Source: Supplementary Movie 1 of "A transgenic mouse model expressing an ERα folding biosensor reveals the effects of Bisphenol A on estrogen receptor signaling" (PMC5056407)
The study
The authors made transgenic mice (FVB background) carrying a split firefly luciferase with the ligand-binding domain of estrogen receptor α between its halves. The sensor is designed to emit light when a ligand folds the domain and luciferin is present. The domain carries G521T, a mutation reported earlier to block estradiol binding.

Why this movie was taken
It belongs to the dynamic imaging of receptor ligands. Two anaesthetised mice lie side by side under a cooled CCD camera (IVIS). By the methods, D-luciferin is infused continuously through the tail vein, 1 µg of ligand is injected under the skin, and images are taken every 5 s for 30 min; the movie's own frame interval is not stated. Grey is the photograph of the mice; colour is emitted light (blue low, through red, to green high; 0.6 to 5 × 10^6 p/sec/cm²/sr). Each mouse has two dark marks, not explained. Ligands tested include raloxifene, DES, 4-OHT and estradiol; which were given here, and where, is not stated.

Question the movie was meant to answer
Does light emission change over time after ligand injection, where on each mouse, and how fast?

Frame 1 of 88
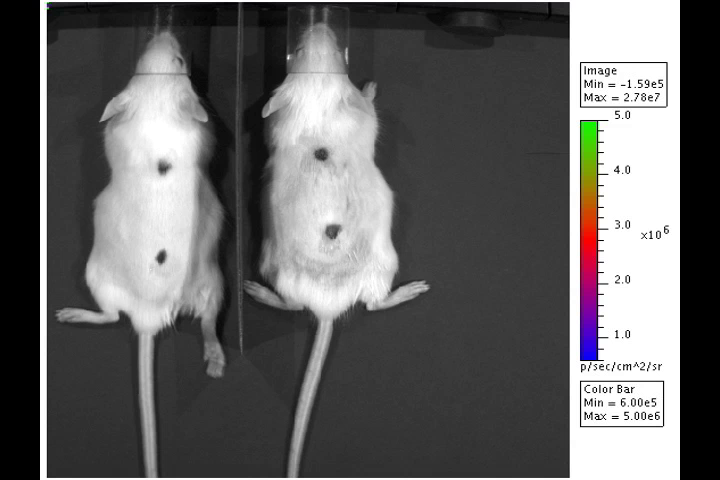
The cells of these mice carry a folding sensor: the ligand-binding domain of estrogen receptor α, held between two halves of firefly luciferase. In ERα generally, ligand binding repositions helix 12 and reshapes the domain. Here that folding should bring the luciferase halves close enough to rebuild an active enzyme, which oxidises luciferin using ATP and oxygen and emits light. Because the sensor protein is already made, it can respond without new transcription, so it could follow ligand arrival within minutes. The G521T change should favour synthetic ligands over the animal's own estradiol, keeping the resting signal low.

The experiment asks where and how fast ligand placed under the skin engages this sensor while blood delivers luciferin. Both anaesthetised mice lie apparently back-up, noses in cones, each with dark marks over the shoulders and lower back, possibly injection sites, though that is a guess.

Neither body shows emission above the display floor of 6 × 10^5, so sensor output is low everywhere; the far higher listed maximum probably comes from a stray pixel in the field's corner, outside the animals. Darkness alone cannot separate unfolded sensor from luciferin that has not yet reached the tissue, or weak light below threshold.

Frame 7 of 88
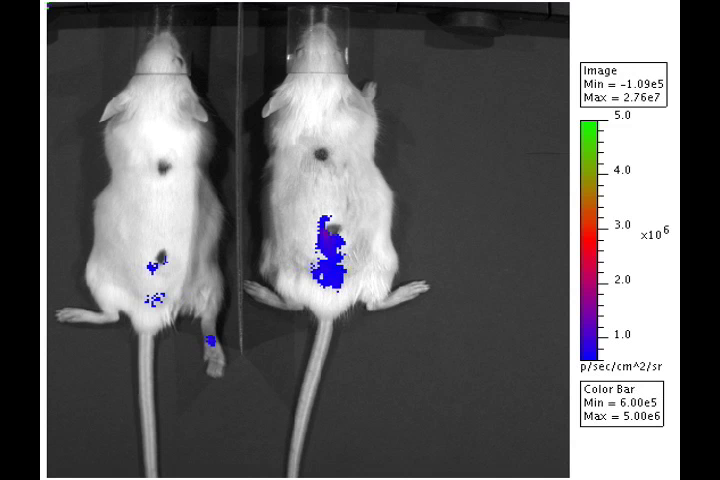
Sensor-bearing tissue over the lower back has begun producing light, so active luciferase and luciferin now meet there. The right-hand mouse leads: emission starts beside its lower mark by frame 3, with flecks toward the tail, and these patches grow and merge by frame 7, when the tissue next to the mark is strongest at roughly 1.5 × 10^6. This pattern would fit ligand spreading under the skin and folding ready-made sensor.

The left-hand mouse responds later and more weakly on its back, with threshold-level flecks at the rump from frame 5 and beside the lower mark only in frame 7. Yet its hind ankle already emits in frame 3, far from either mark. That argues against purely local ligand action: arriving luciferin probably also reveals basal sensor activity, most easily through thinly haired skin.

Tissue around both upper marks stays below threshold, so a mark alone does not predict a response. Luciferin delivery and ligand-driven folding remain inseparable here.

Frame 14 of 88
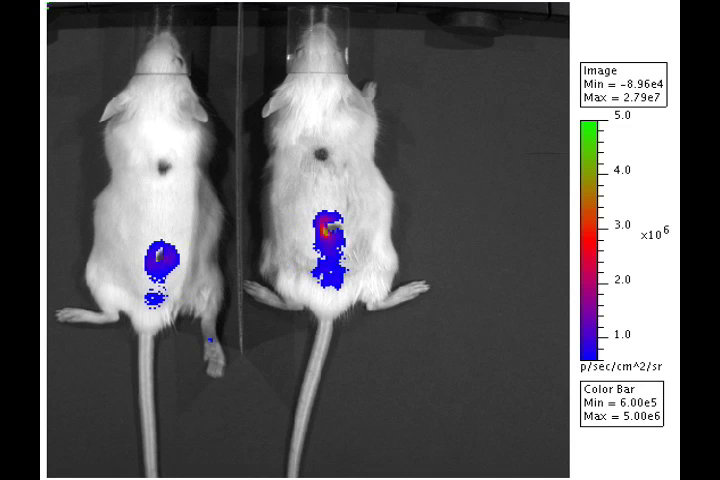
The sensor's output is becoming concentrated in the tissue around each lower mark. Through frame 13 the change is slow: the left mouse's patch beside the mark fills in, and the right mouse's hottest spot creeps up. At frame 14 both jump. Emission now encircles the left mark at roughly 1.5 × 10^6, and tissue beside the right mark reaches about 3.5 × 10^6.

The left ankle fades in the same frame, and the right rump patch shrinks slightly. A body-wide rise in luciferin should lift every site, so this divergence favours a local change, probably more folded sensor near a ligand depot, or locally better luciferin delivery. The dark centre of the left ring may be the mark absorbing light from tissue below.

Caution is needed: frame 8 showed a smaller rise of the same kind that reversed by frame 9, and simultaneous jumps in two animals could reflect a shared acquisition effect. The upper marks stay below threshold.

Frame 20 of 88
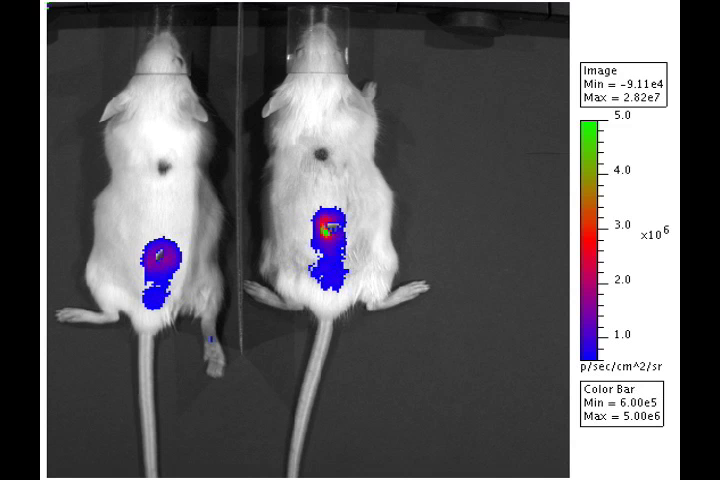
Sensor-bearing tissue beside both lower marks keeps raising its output, and the gain now holds. After a partial dip in frame 15, the right mouse's peak climbs to near the top of the scale, about 4.5–5 × 10^6, by frame 17 and stays there; further increases at the peak would be hidden. The left mouse's tissue around its mark brightens from about 1.3 to 1.7 × 10^6, and its rump patch fills in and almost joins it by frame 20. Ligand spreading from a depot and folding more sensor could produce this, with light scatter blurring the edges, but better local luciferin supply would look similar.

The left ankle goes the other way. Its emitting spot, steady in frames 7–13, shrinks unevenly, is absent in frames 17 and 19, and is only a fleck at frame 20. The right rump fluctuates without a trend. Tissue far from the marks therefore loses light while tissue beside them gains it, which a body-wide rise in luciferin alone would not do. Falling luciferin delivery to that limb could explain the ankle's loss. Both upper marks remain below threshold.

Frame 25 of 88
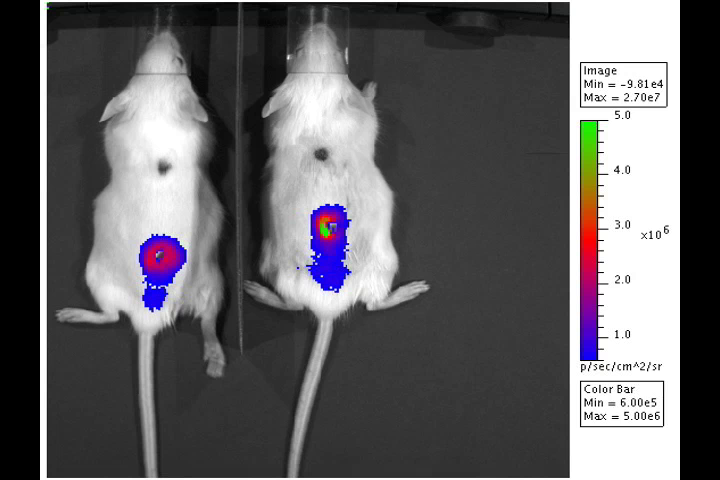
Sensor-bearing tissue around the left mouse's lower mark is now the fastest-growing responder: more active luciferase, better supplied with luciferin, or both. Its output rises to about 2 × 10^6 by frame 22, slips in frame 23, then steps up in frame 24 to about 2.4 × 10^6 and holds at 2.5 in frame 25. The emitting area also widens, as ligand spreading outward and folding more sensor might cause, but a brighter source scattering more light above threshold would look similar.

The right mouse's peak stays near the scale limit, but the unclipped tissue around it gains roughly 30% over frames 20–25, against about 50% around the left mark. The right response is therefore still rising, and its clipped peak is not evidence of sensor saturation.

Frame 23 is a small loss shared by both mice: unclipped tissue beside each mark falls by 7–8%, both rump patches thin, and the ankle drops out. All except the ankle recover in frame 24. Equal fractional losses in two animals suggest a brief change in light collection rather than receptors unfolding. Sustained gain thus remains confined to the lower marks, while both upper marks stay dark.

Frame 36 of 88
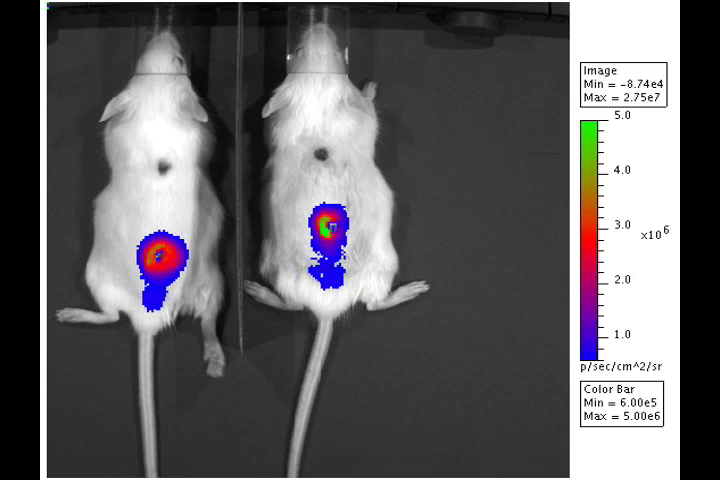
Luciferase activity in the tissue around the left mouse's lower mark keeps building, so the response there has not reached a plateau. Output stays near 2.5 × 10^6 to frame 27, whose image repeats frame 26, reaches about 2.7 by frame 28, just over 3 by frame 31 and about 3.6 on the mark's brightest flank by frame 36. Most of the gain is in the existing ring and the outer edge advances only slightly, which fits more sensor folding near a ligand depot better than a fast-spreading front. Light now shows through part of the mark's dark centre, supporting my guess that the mark screens emitting tissue below.

Frame 30 interrupts this in both mice: tissue at both marks loses 5–8% and both rump patches break up, then all recover in frame 31. That again looks like shared light collection, with weak tissue crossing the threshold.

The right mouse's unclipped tissue gains only about 15% over frames 25–36, against over 40% on the left, so its response is slowing. Its rump patch shrinks by about a fifth between those frames while the mark brightens, so the two sites diverge, though threshold flicker adds to this. Rising body-wide luciferin alone therefore explains the pattern poorly; improved local delivery remains possible. The upper marks and the ankle stay below threshold.

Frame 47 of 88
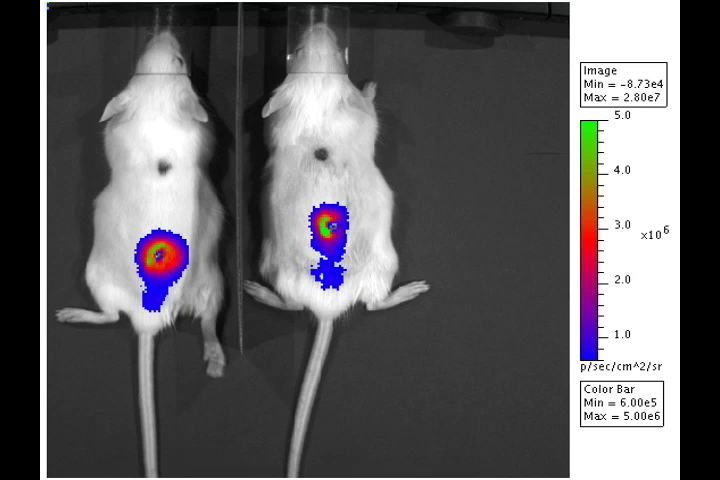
Sensor activity around the left mouse's lower mark still rises, but more slowly: the brightest flank climbs steadily from about 3.6 to 4.4 × 10^6, and the tissue around it gains about 15%, against over 40% in the previous interval. The bright arc extends along the ring while the outer edge advances little, so more luciferase is working within tissue that already responded. A ligand depot approaching balance between sensor folding and ligand clearance could slow the rise this way, but so could luciferin supply settling against its use.

The right mouse has levelled off. Its clipped crescent keeps nearly the same size, and the unclipped tissue around it changes by only about 1%. A plateau need not mean that every sensor is occupied.

Frame 43 is another small loss shared by both mice, 6–8% beside each mark, with both rump patches thinning and then recovering over the next frames. Between such dips the right rump still ends about 15% smaller than at frame 36, although its mark is level, so weak tissue there may be losing output. A faint fleck returns at the left ankle in frames 42 and 44–46. The upper marks stay dark.

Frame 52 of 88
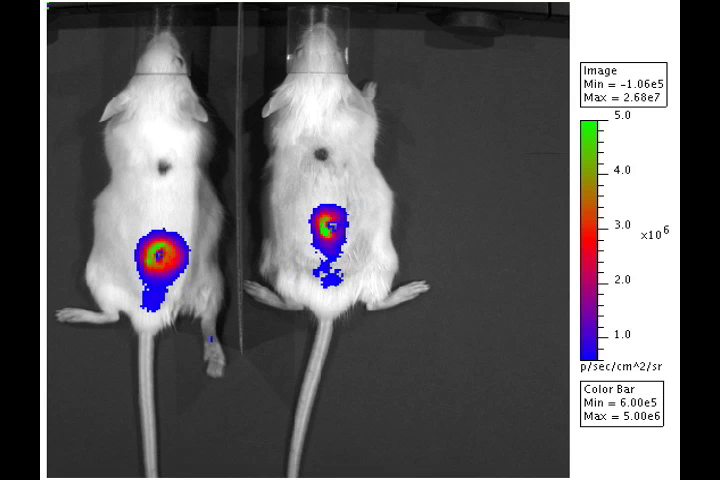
Sensor-bearing tissue around the left mouse's lower mark is still gaining output, but only slowly, about 6% over this interval. Its brightest flank edges up from about 4.4 to 4.8 × 10^6, and the outer edge stays put, so the extra luciferase activity comes from tissue already responding. This fits folding approaching a balance with ligand loss, or luciferin supply limiting the reaction.

The right mouse has begun to slip. The unclipped tissue around its crescent loses about 5%, and the emitting patch contracts by about a tenth. Its rump patch falls faster, from 570 to 370 image points above threshold, and becomes broken. It has been shrinking since well before this interval, so a real local decline now fits better than threshold flicker alone.

Flecks recur at the left ankle in frames 48, 49, 51 and 52, probably basal sensor activity near threshold with luciferin still reaching the limb. One mark rises while the other falls, so a common change in light collection or luciferin cannot explain this interval alone. The upper marks remain dark.

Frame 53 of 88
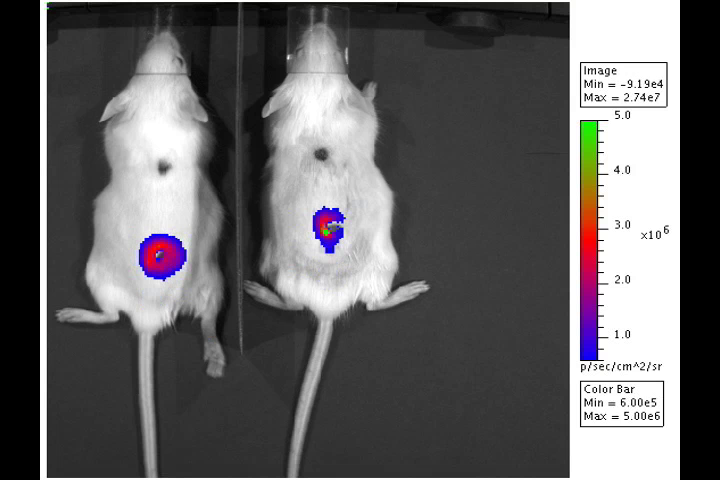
Light output from the sensor falls abruptly in both mice, the first large reversal of the movie. Tissue around the left mouse's lower mark drops from about 4.8 to 2.9 × 10^6, while the right mouse's clipped crescent shrinks to a small spot. Both rump patches and the ankle fleck disappear together.

The loss is the same fraction everywhere it can be followed, 39–40% beside both marks, in bright and dimmer tissue alike. It is a proportional loss, not a shifted baseline. The tissue opposite the right mouse's crescent drops below threshold simply because it was dim, and the rumps were only just above the floor.

Wild-type ERα binds estradiol and 4-OHT with sub-nanomolar affinity [PMC4821807], so sudden unfolding by an equal fraction in two animals is unlikely if this is a 5-s step. Changed light collection is the most plausible cause; a shared interruption of luciferin delivery or an unshown time gap would have to strike both mice equally. The stray corner maximum does not fall, which weakly argues against simple rescaling of the data. The next frames must show whether this loss persists. The upper marks remain dark.

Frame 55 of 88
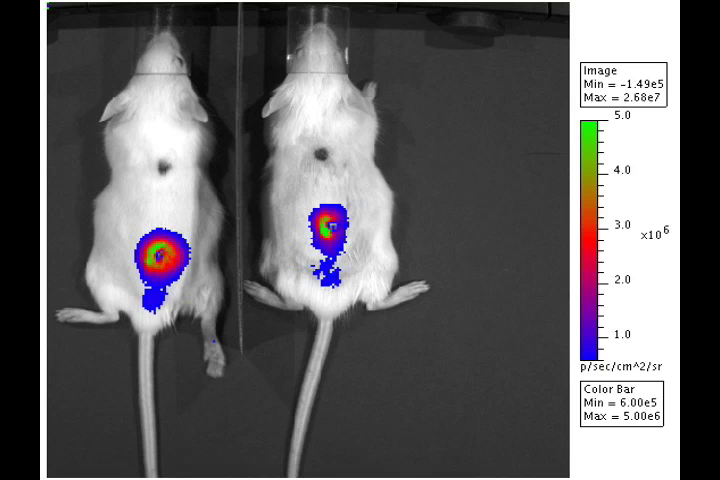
Light output recovers in both mice within two frames, so the drop at frame 53 was not a lasting loss of sensor function. Tissue around the left mouse's lower mark climbs from about 2.9 to 4.1 × 10^6 in frame 54, then to about 4.8 in frame 55, its earlier level. The right mouse's clipped crescent regrows, both rump patches return as flecks and then fill in, and the ankle fleck reappears.

The recovery is matched step by step: tissue beside both marks is back to 83–84% of its frame 52 output in frame 54 and to all of it in frame 55. That is hard to explain by receptors unfolding and refolding independently in two animals. More probably the folded sensor persisted while light collection, or luciferin supply, was briefly disturbed in both. The graded return could reflect luciferin refilling the tissue, but both animals would have to refill equally fast, so an acquisition fault lasting more than one frame fits at least as well. The upper marks stay dark.

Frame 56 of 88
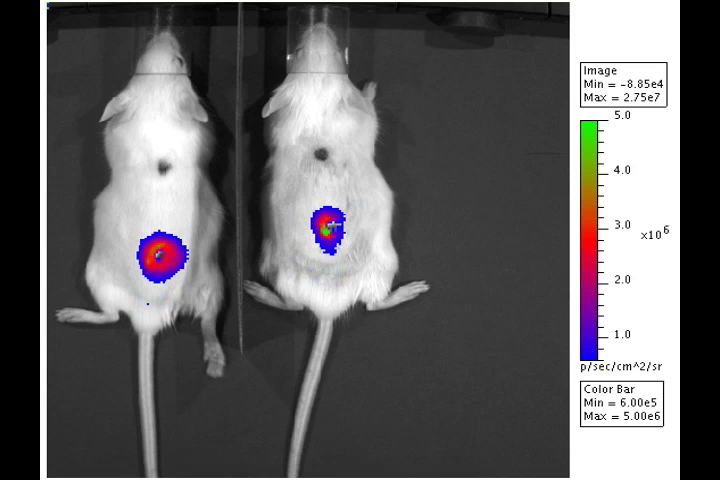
The sensor's light output drops again in both mice, undoing the recovery seen at frame 55. Tissue around the left mouse's lower mark falls from about 4.5–5 to roughly 3–3.5 × 10^6, and the right mouse's clipped crescent shrinks to a small spot. Both rump patches disappear except for one fleck on the left, and the ankle is dark again. A shared loss of about a third would explain all of this, since the rump tissue was only just above threshold.

This repeats the frame 53 fall, including the loss beside the right mouse's mark. Receptors in two animals are unlikely to unfold and refold together twice within a few frames. Luciferin already in tissue should also drain gradually if steps are near 5 s, so I now favour altered light collection over the luciferin refilling I suggested at frame 55, although a pulsing shared infusion remains possible. The folded sensor probably persists near both lower marks, but frame-to-frame brightness no longer measures it reliably. The upper marks remain dark.

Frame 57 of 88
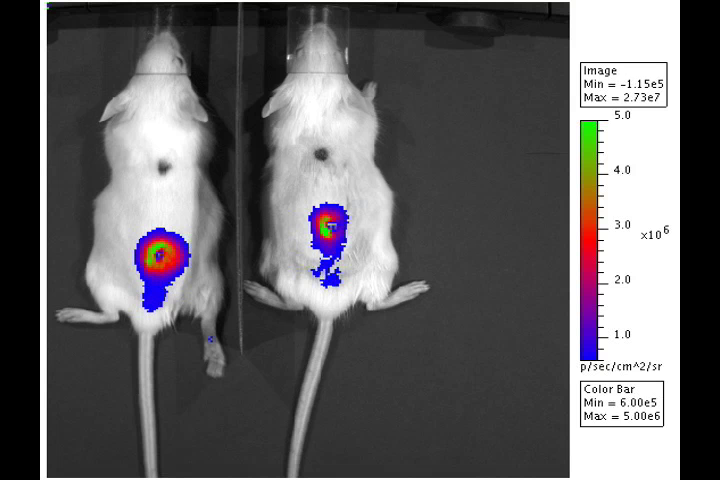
The sensor in both mice returns to full output within a single frame, so the folded, active luciferase evidently survived the dip at frame 56. Tissue on the brightest flank of the left mouse's lower mark goes from about 3.5 to nearly 5 × 10^6, and the right mouse's clipped crescent regrows beside its mark. Both rump patches reappear, the left one joined to the main patch, and the ankle fleck returns.

Every site recovers where it was before, by the same fraction in both mice, and faster than in frames 54–55. That fits restored light collection better than receptors refolding or luciferin gradually refilling tissue, although a pulsed shared supply is not excluded.

Compared with the other high frames, the unclipped tissue around the left mark matches its frame 52 level to within about 1%, and the right is within about 2%. The left mouse's long gain in folded sensor or luciferin supply has therefore probably flattened beneath the fluctuations. The upper marks stay dark.

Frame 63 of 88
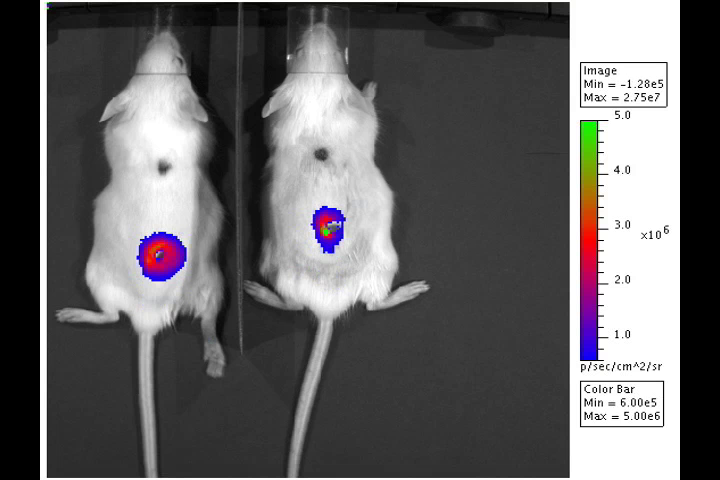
Sensor-bearing tissue around the left mouse's lower mark holds a near-steady output through frame 62, then both mice lose about a third of their light together at frame 63. During the steady phase, the left mouse's brightest flank stays near the 5 × 10^6 limit, and its unclipped tissue changes by about 1%. Ligand binding and loss, or luciferin supply and use, have come close to balance there. The right mouse slips by about 4%, and its rump patch becomes more broken, so its decline continues slowly. Frame 60 adds a small shared dip of about 5% that thins both rumps and recovers in frame 61.

At frame 63 the left flank falls to about 3.4 × 10^6, the right crescent shrinks to a small spot, and both rump patches and the ankle fleck vanish. Both marks lose the same 32%, and the weak sites were so near threshold that this one proportional loss would erase them. This third large fall, like those at frames 53 and 56, is too synchronous for independent receptor unfolding. Their uneven spacing also fits a regularly pulsing luciferin supply poorly, so altered light collection remains likelier, though an irregular shared supply is possible. The upper marks stay dark.

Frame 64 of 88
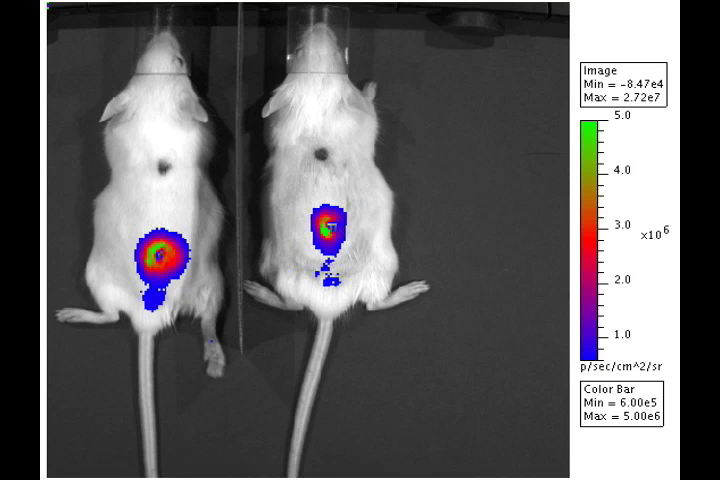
The folded sensor near both lower marks survived the third dip, because its light returns within one frame. Tissue on the brightest flank of the left mouse's mark goes from about 3.4 back to 4.9 × 10^6. The right mouse's clipped crescent regrows, and tissue on the other side of its mark rises above threshold again. Both rump patches reappear, the left joined to the main patch and the right more broken, along with a single ankle fleck.

Tissue beside both marks returns to within about 2% of its level before the dip, so the movie shows neither abrupt ligand loss nor a new wave of folding there. The right rump is the exception: it covers only about 60% of its frame 62 area, continuing its decline, although tissue so near threshold exaggerates small losses.

Independent receptor refolding in two animals remains unlikely. Luciferin refilling tissue would probably be less abrupt if steps are near 5 s, though the interval is unknown. The stray corner maximum again barely changes (2.75 to 2.72 × 10^7). If it is electronic, that fits reduced light collection better than rescaled data, but does not exclude a shared luciferin interruption. The upper marks stay dark.

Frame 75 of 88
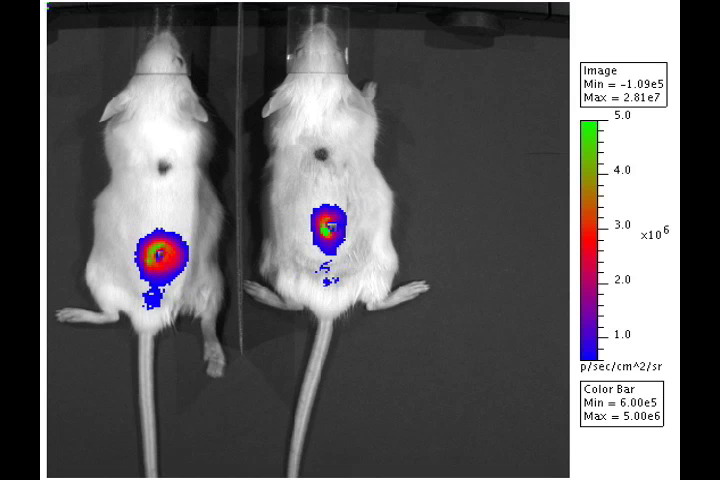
The sensor near both lower marks now loses output slowly and together in the two mice. From frame 64 to 75 the unclipped tissue around each mark falls by about 7%, and the left mouse's brightest flank goes from 4.9 to about 4.5 × 10^6. The right mouse's near-maximal tissue is now a compact spot with little of its crescent. No abrupt shared dip interrupts this stretch, so it is a gradual decline rather than another fluctuation.

Weakly emitting tissue declines too. The ankle fleck is last seen in frame 65. The left rump patch loses about 30% of its area and the right more than half, although the right rump's brief thinning at frame 68 and recovery at frame 69 show that threshold flicker still adds to this.

An equal fractional fall in two animals, at strong and weak sites, points to a common cause, such as less luciferin reaching or remaining in the tissue, or drifting light collection. Ligand clearance or loss of luciferase activity could contribute, but nothing here requires both mice to lose them at the same rate. The upper marks stay dark, so the response remains confined to the lower back.

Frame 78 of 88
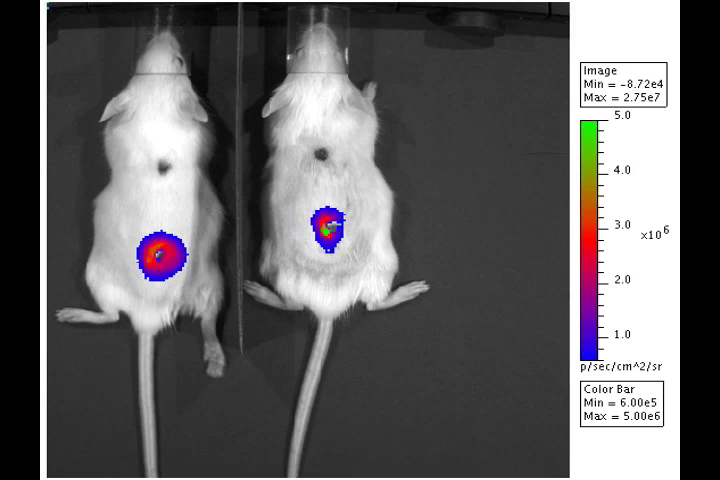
The sensor's slow decline continues through frame 77, by only 1–2%, and then its light falls together in both mice at frame 78, the fourth large drop. Tissue on the brightest flank of the left mouse's lower mark goes from about 4.5 to 3.5 × 10^6. The right mouse's compact near-maximal spot shrinks further, tissue on the other side of its mark falls below threshold, and both rump patches vanish.

Both marks lose the same 22–23%, a shallower drop than the earlier three. Independent receptors are unlikely to release ligand in step across two animals, so the sensor near the marks probably remains folded. The gaps between drops (3, 7 and 15 frames) argue against a regularly pulsing luciferin supply, and altered light collection remains likelier. A lasting fall in delivered luciferin would look the same in one frame, so recovery is the test.

Before the drop, both rumps stay thinner than at frame 64, consistent with the slow shared decline. The upper marks stay dark.

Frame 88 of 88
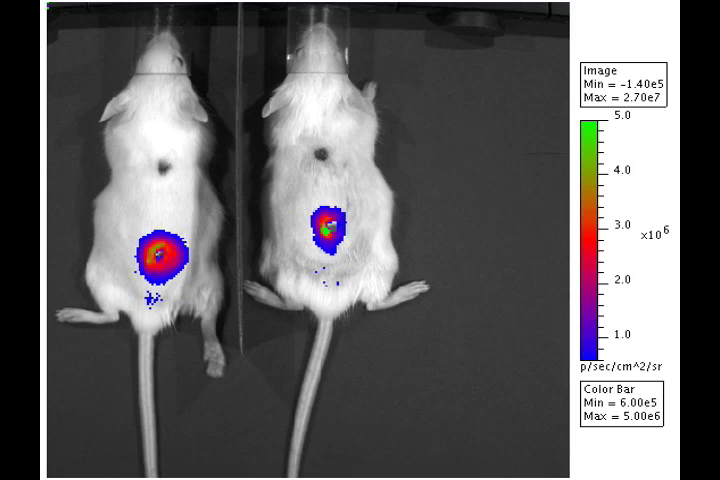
The sensor's output recovers from the fourth dip in one frame, almost completely, and then resumes its slow decline to the end. At frame 79 the tissue beside both marks is back within 2–3% of its level before the dip, so the folded sensor survived again. From there to frame 88 it loses a further 8–9% in both mice: the left mouse's brightest flank goes from about 4.4 to 4.0 × 10^6, and the right mouse's near-maximal area remains the compact spot it had already become. The left rump returns smaller than before and thins to scattered flecks by frame 88, detached from the main patch, and the right keeps only a few.

The decline is no longer in doubt: since frame 57 unclipped tissue beside both marks has lost about 20–25%. Falling luciferin, drifting light collection, loss of luciferase activity or ligand clearance could each cause it; similar fractions in two mice and loss at weak sites favour a shared cause.

Overall, output rose locally beside both lower marks, sooner in the right mouse, levelled off, and then sagged. Local ligand-driven folding is the likeliest explanation for the rise, but without a vehicle control or known injection sites it remains an inference. The upper marks never emitted above threshold.

